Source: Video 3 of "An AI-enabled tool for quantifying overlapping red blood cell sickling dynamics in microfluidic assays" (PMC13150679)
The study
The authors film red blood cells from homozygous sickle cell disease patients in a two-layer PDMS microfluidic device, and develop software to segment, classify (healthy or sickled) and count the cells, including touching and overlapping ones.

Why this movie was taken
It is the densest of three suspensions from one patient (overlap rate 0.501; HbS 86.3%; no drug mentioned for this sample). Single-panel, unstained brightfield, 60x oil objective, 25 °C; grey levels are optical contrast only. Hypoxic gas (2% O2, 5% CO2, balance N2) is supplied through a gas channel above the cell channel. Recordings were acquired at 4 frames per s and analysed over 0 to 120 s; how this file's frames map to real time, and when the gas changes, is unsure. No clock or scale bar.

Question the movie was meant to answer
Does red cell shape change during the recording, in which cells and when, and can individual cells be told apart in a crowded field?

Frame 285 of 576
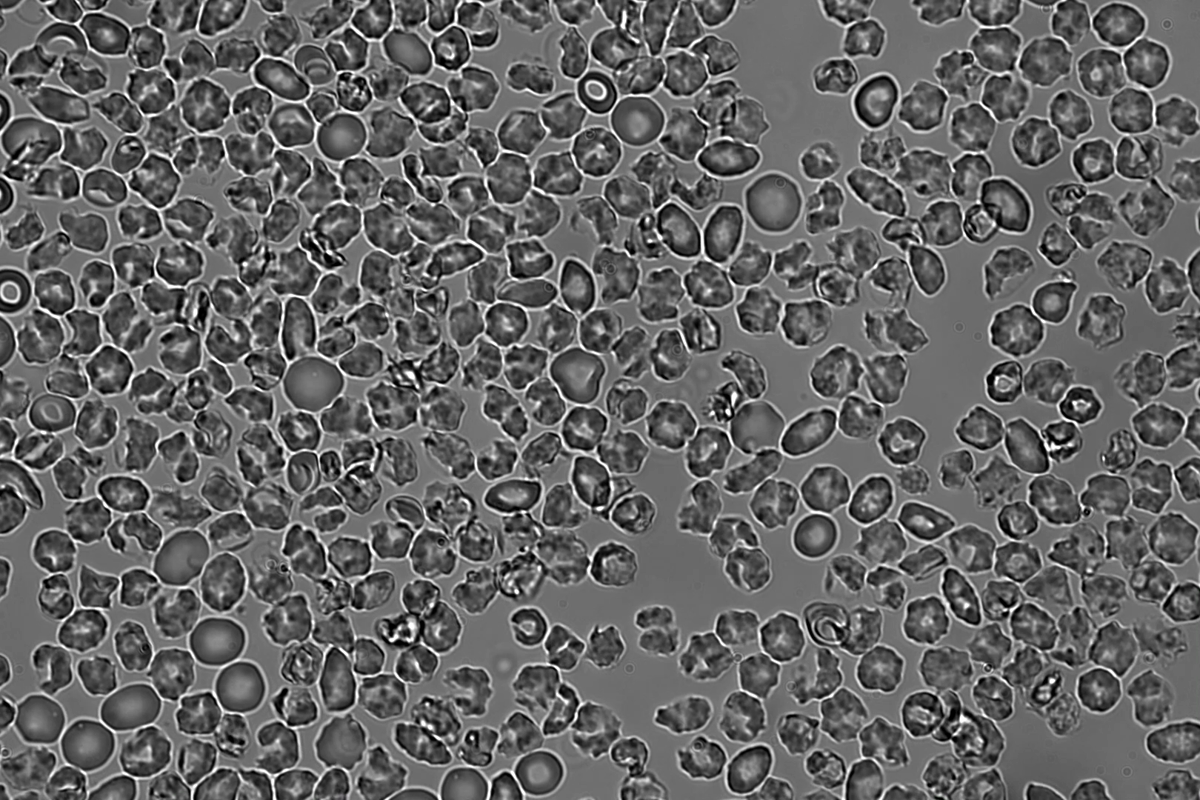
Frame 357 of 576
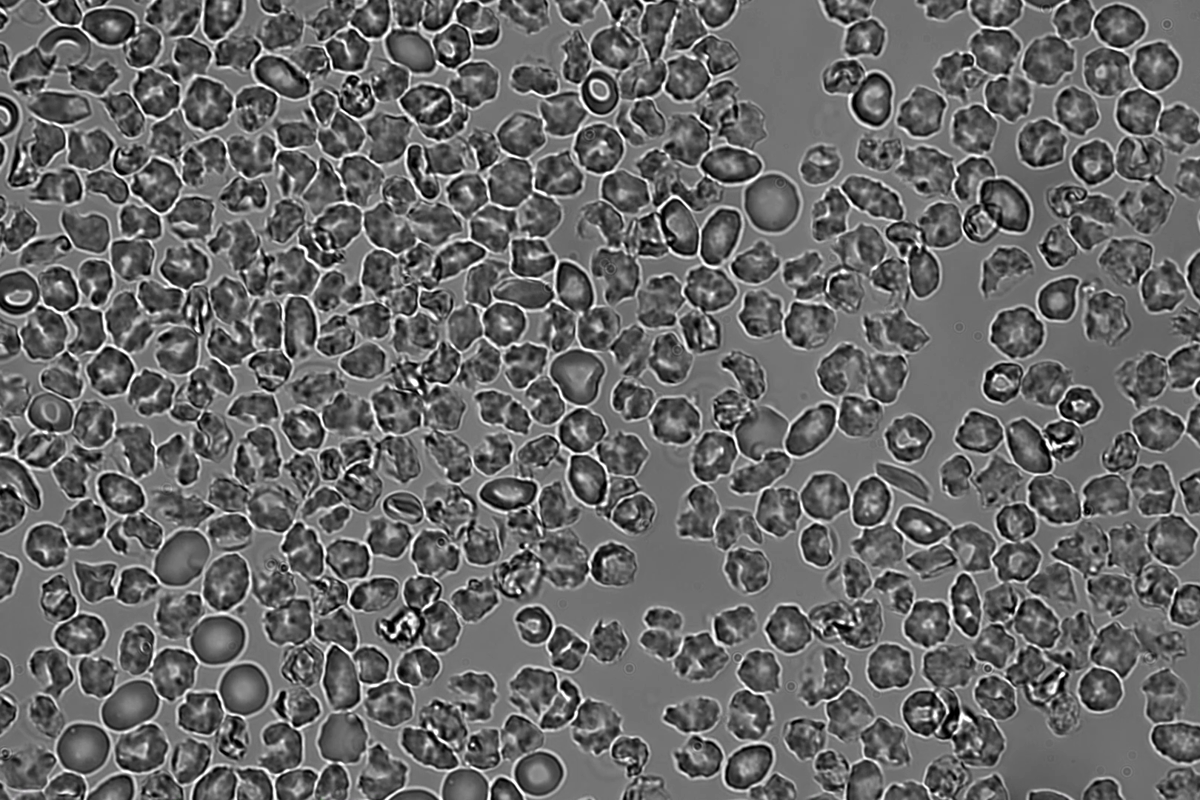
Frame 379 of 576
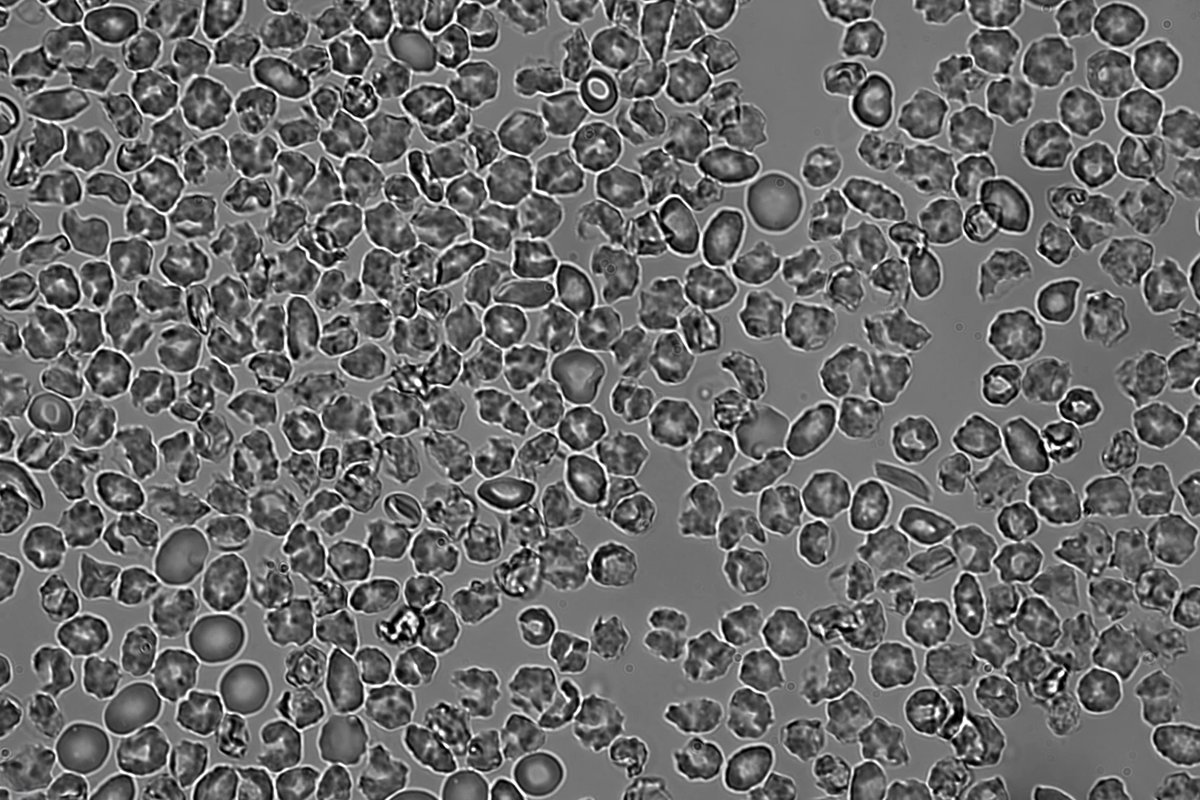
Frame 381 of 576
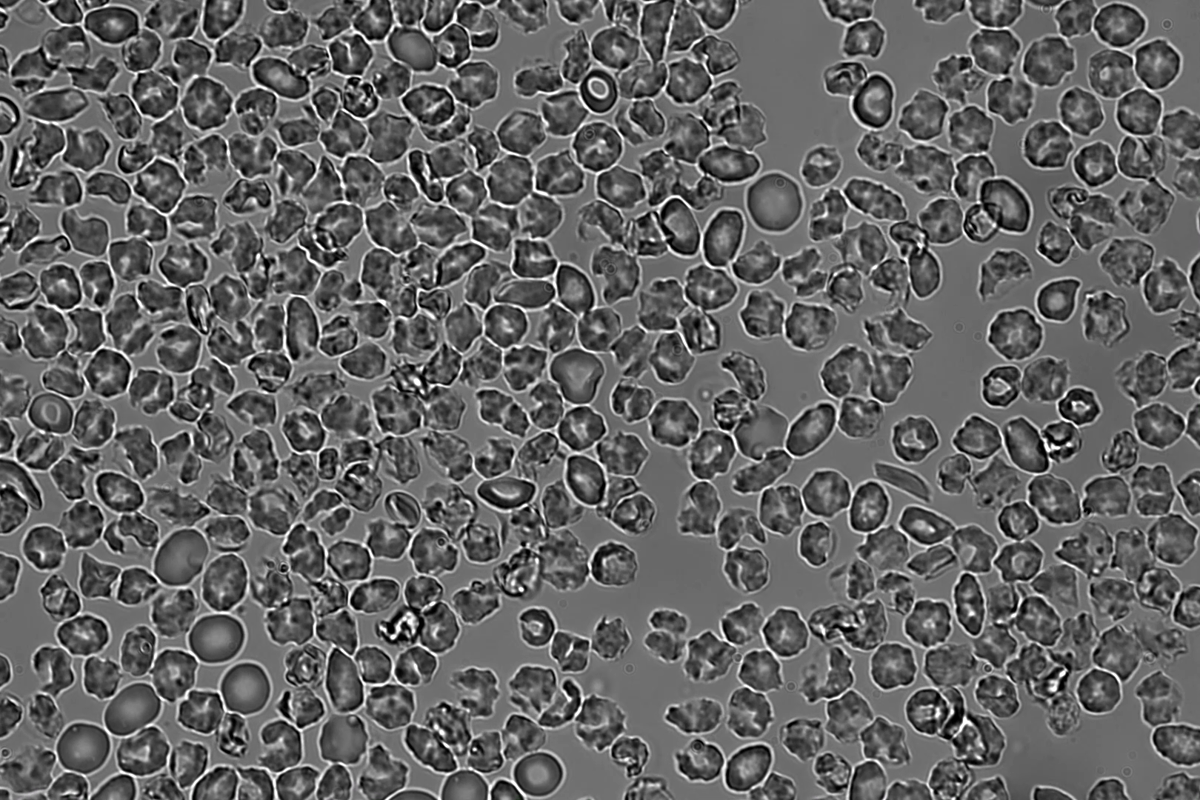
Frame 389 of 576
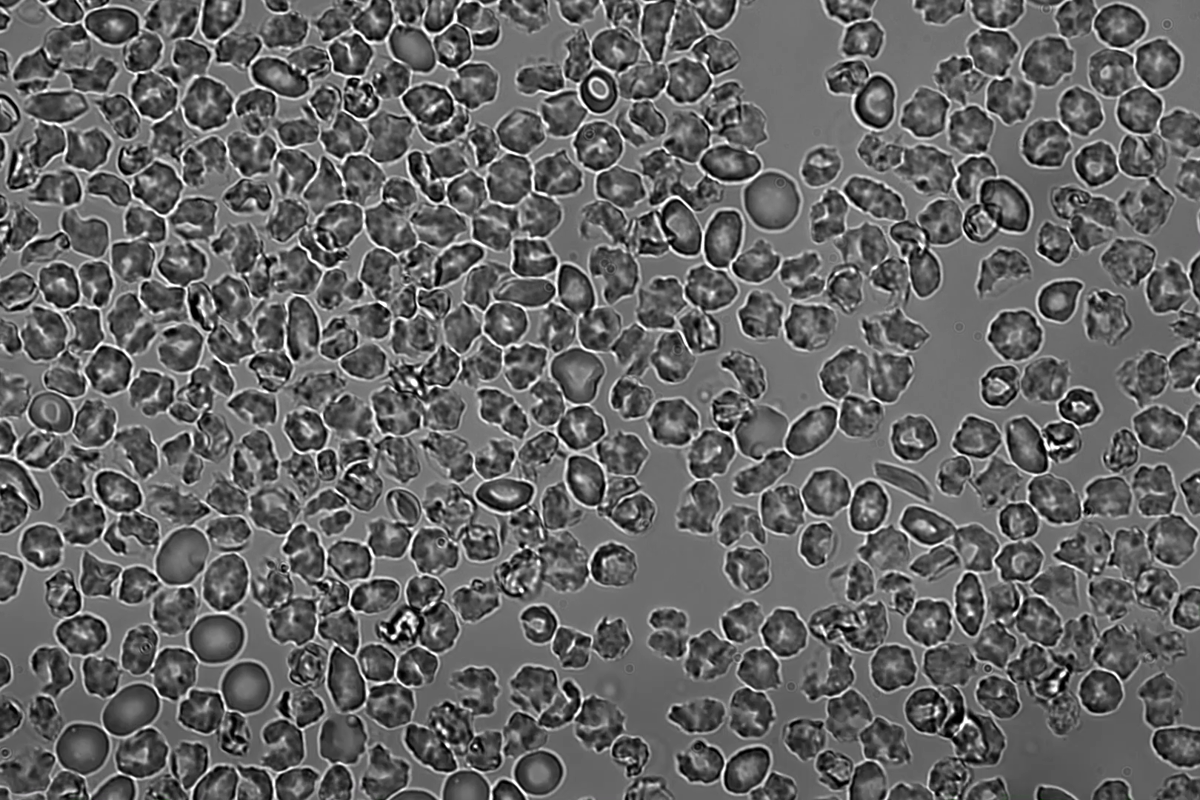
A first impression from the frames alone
Reversible switch from spiny cell to smooth rod and back. Seen: a small spiny cell draws out into a smooth slender rod within some 40 frames, stays a rod through the hypoxic plateau, and returns to a small spiny cell during recovery. Inference: one aligned fibre bundle stretches a wrinkled membrane and irons out its spines, and the spines return because they are stored in the membrane and skeleton. It is also the clearest classic rod among mostly knobbly cells in this movie, so a small, slow-nucleating, already damaged cell may favour a single fibre domain. Established: few nucleation sites favour aligned domains.

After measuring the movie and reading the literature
A spiny sickle cell becomes a smooth rod
In one low-oxygen episode, a single small spiny red blood cell from a sickle cell patient stretched to twice its length as a smooth rod and then shortened and grew spines again, something none of the 19 other clearly spiny or granular cells followed did.

In a crowded field of sickle-patient red cells, one small cell is covered in fine spines from the first frame, while oxygen is still plentiful. It stays so while most neighbours turn knobbly. At about frame 285 it draws out along one axis, and on the hypoxic plateau it is a smooth, tapering rod 65 by 19 px, from about 32 by 25 px. On recovery it shortens within some 15-25 frames, bumps appear on its edge while it is still long, and it ends rounded and spiny. Tracking through all 576 frames gives no step above 1.5 px. The observation is confirmed, for one cell and one cycle.

It is not a general habit of spiny cells. Of 7 other clearly spiny cells in this movie none became a smooth rod, and none of 12 spiny or granular cells in three other undrugged movies did; they turned knobbly or stayed spiny. My automated search missed the known rod, so these counts rest on eye.

The cause is untested. Polarised light, cell height and a second cycle are needed and cannot be had from these files. One axis, tapered ends and faint lengthwise striation fit one dominant fibre bundle. Spines fading as the cell lengthens fits slack membrane being taken up. But texture falls before length has changed as much, and after correcting for a 10% contrast drop the spines come back stronger at a given short length than when they left: 0.063 out and 0.102 back at 40 px. The outline is poor there, so this is not proof of a separate mechanism, but it rules out claiming that length alone sets the spines. The final spines look coarser, and return to the same places is not shown.

The proposed selection rule is not supported. The cell is a late sickler (118 others: median onset frame 141, 7 at or after 284), yet 0 of 12 usable late cells became rods.

The source paper sorts cells as healthy or sickled. The figures of this field that I opened (4, 6, 9, S1) show thumbnails and counts, and the text and supplement passages do not describe the switch; analysis stops at 120 s, before recovery. The nearest paper opened, PMC13081915, recognises echinocytes and elongated cells as classes in static normoxic images and says dynamic behaviour was not assessed. What is left as new is one filmed conversion and return: a clear single-cell example of known sickling, with a membrane-reserve idea worth testing.

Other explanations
1. Two different cells: excluded by tracking in 576 of 576 frames.
2. Rotation: under 5% for a flat cell turning edge-on, because length doubles in place through intermediate ovals; a long axis first hidden along the light path is not strictly excluded without height.
3. Focus change: unlikely; neighbours stay sharp and the contour itself changes.
4. Pulling by neighbours: about 5%; ends taper freely and reversal goes with unsickling of the field.
5. Chemical loss of spines (pH, deoxygenation) rather than stretch: about 20%. For it: texture leads length, and return is not the mirror of loss. Against: several spiny cells in the undrugged movies keep spines in hypoxia, e.g. at (771,565) and (1040,556) in s002 and (920,229) in s005.
6. Leukocyte or platelet: unlikely; granular bodies elsewhere do not respond to gas, this one does and reverses.

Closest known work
PMC13081915 (opened by keyword), nearest: sorts sickle-patient cells into discocytes, echinocytes, elongated/sickle, granular and reticulocytes. Same: both end shapes are recognised classes. Differs: static images under normoxia; it says dynamic deoxygenation and tracking of single cells were not assessed. Left as new: one cell followed from the spiny to the smooth rod shape and back.
PMC11008125 (opened by keyword): same group, per-cell shape factors during sickling; no spiny-to-rod case in the passages returned.
PMC5367819, PMC11256192 (abstracts only): single-cell sickling model; shape response to scavenger level.
From memory, not retrieved (title search failed): Christoph, Hofrichter and Eaton on domain number and sickled shape; it would cover the single-domain rod.

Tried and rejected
Threshold segmentation lost the cell, replaced by a polar contour. Automated rod search missed the known rod. First onset measure kept 2 cells; the looser one kept 118 of 181 and is biased toward separable cells, with 4-frame steps. In the late-cell montage 14 windows were shown; two at the right edge, (1184,226) and (1188,505), were off target, leaving 12. The spiny-labelled windows in a check were partly off target and are replaced by a check. Withdrawn from my first draft: 'little hysteresis', which rested on texture not corrected for the contrast change. Rejected: late onset alone yields rods. Not attempted: matching individual spine sites.

